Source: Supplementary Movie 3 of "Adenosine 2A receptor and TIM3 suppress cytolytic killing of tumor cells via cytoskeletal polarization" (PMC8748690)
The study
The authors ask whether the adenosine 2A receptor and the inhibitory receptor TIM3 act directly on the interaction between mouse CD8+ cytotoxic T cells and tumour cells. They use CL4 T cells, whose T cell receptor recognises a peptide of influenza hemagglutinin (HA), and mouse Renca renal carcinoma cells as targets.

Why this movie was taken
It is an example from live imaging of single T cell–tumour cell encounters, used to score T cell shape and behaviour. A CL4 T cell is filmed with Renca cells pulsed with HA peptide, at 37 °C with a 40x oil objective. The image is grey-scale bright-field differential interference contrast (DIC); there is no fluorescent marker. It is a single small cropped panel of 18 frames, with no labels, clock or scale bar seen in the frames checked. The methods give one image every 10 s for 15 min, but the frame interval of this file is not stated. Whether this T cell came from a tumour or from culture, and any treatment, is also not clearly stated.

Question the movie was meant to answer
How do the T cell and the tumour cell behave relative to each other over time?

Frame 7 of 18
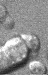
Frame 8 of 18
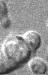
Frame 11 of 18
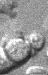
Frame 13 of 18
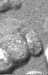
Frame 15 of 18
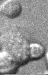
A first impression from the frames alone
Protrusions at one end of the couple precede a slide toward that same end. Seen: the first contact sheet runs over the tumour cell's upper surface (5) and is lost by 6-7. Low structures then appear at the opposite end of the contact: a skirt (7-8), a taper (9-10) and a wedged lobe (11). The later slide (13-18) goes in that direction, with no clear reversal. Inference: the T cell may have kept a hidden front-rear bias while it looked stopped and rounded, so the quiet phase would be suppressed crawling, not a fully symmetric synapse. This is one cell, the owner of the lobe is uncertain, and the match could be chance.

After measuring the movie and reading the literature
Killer T cell creeps before its obvious slide
In one filmed pair, a killer T cell that looked stopped on a tumour cell was already creeping, from about the third frame after contact, in the direction of its later slide, so most of the low bulges on that side accompany the movement and cannot be shown to predict it.

Two tests this finding needs cannot be run: prediction needs many couples, and lobe ownership and polarity need membrane, actin and centrosome labels. What follows is one couple in one movie.

A killer T cell that meets a tumour cell should flatten against it and stay. This one, a tumour-infiltrating T cell filmed every 20 s, ends lower on the tumour cell's flank. The first reader proposed that low protrusions on a quiet, rounded cell foretold the slide.

The structures are there. The upper sheet withdraws, and a skirt appears below the T cell in frame 7, far beyond noise. A taper and wedge follow in 9-11, and the later movement goes that way. Ownership is open: the tumour flank is in DIC shadow, the spot is already darkened in frame 6, and a neighbour is close.

The pause is only partly there. An outline-free angular correlation gives a drift toward the later slide of 5.0° per frame over frames 8-11 and 6.5° over 8-12; in Movie 4's real pause it reads 0.2°. Both hand-marked contact ends also move that way. So the taper and wedge accompany movement. Several results go the other way. The step 7 to 8 is backward, leaving no clear net drift over 7-11; the body centre is nearly flat in 8-10; and the skirt in frame 7 comes before clear drift. The correlation also recovers the visible slides only with wide ranges, and hand drift fades with a 3-pixel reading error.

Support elsewhere is 0 of 3 movies, with only Movie 4 able to test the idea. There, feet appear at both ends during the pause, including one opposite to the slide. Neck activity favours the slide side, but that is the shadow side. Movies 1 and 2 show no clear slide.

The paper already uses this couple in Fig. 5c as its translocation example, plots frequency in 5d and 7c, and scores lamellae separately in 5b and 7d. It does not relate lamella side to slide direction. Loss of synapse symmetry before T cell motility and contact kept while moving are known; human CTL have been scored with the same readouts.

Verdict: seen are the low structures, the shared direction and an early creep from about frame 8. That fits slowed crawling rather than a fixed synapse in this couple. Hidden polarity, cause and prediction are untested, and the translocation itself is the paper's own result.

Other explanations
1. Protrusions in a truly stopped cell reveal hidden polarity and foretell the slide (strict reading); about 15%. FOR: the frame 7 skirt comes before clear drift; body centre nearly flat in 8-10. AGAINST: drift is under way when the taper and wedge appear; 0 of 1 testable other movie supports it clearly.

2. Skirt and lobe are mainly tumour foot, tumour shadow or the neighbour's edge; about 20%. FOR: thick dark tumour flank, box already darkened in frame 6, neighbour's top edge near y 57-61 in frames 7-8. AGAINST: the frame 7 skirt is far above noise and continuous with the T cell's lower side. Untestable without a membrane label.

3. Passive movement from tumour rotation, spreading or flow; about 5%. FOR: tumour outline changes from frame 12. AGAINST: tumour-patch shifts are at most 3.6 px per step without a matching trend, but registration error is high (0.73-0.95), so weak.

Persistence of the downward approach in frames 3-5 (seen by eye, not measured) is compatible with any T cell-driven reading.

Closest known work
Nearest: PMC8748690 (source, opened): same couple, same translocation; lamellae and translocation scored separately, not compared in direction.

PMC12207883 (opened): human CTL with off-interface lamellae, translocation and detachment under weak stimulus; no direction analysis in the passages read.

PMC7049817 (opened): T cell synapses lose symmetry and elongate before motility resumes, and lamellar protrusions might eventually drive motility; naive CD4 cells on antigen-presenting surfaces.

PMC5775504 (opened): motile contacts (kinapses) that keep TCR engagement, with protrusions formed and retracted off the spot; planar surfaces.

Sims 2007 was seen only as a citation. LEFT AS NEW: only the untested link between protrusion side and slide direction.

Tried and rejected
Tumour-patch registration: high error, no usable correction. Thresholded ring kymograph: merges with shadow and neighbour late, and its hint of slowing in 11-14 was not borne out. Left/right neck activity in Movie 4: favours the slide side but biased by DIC shadow. My first claim that movement was continuous from coupling was dropped after the outline-free test showed a backward step 7 to 8.

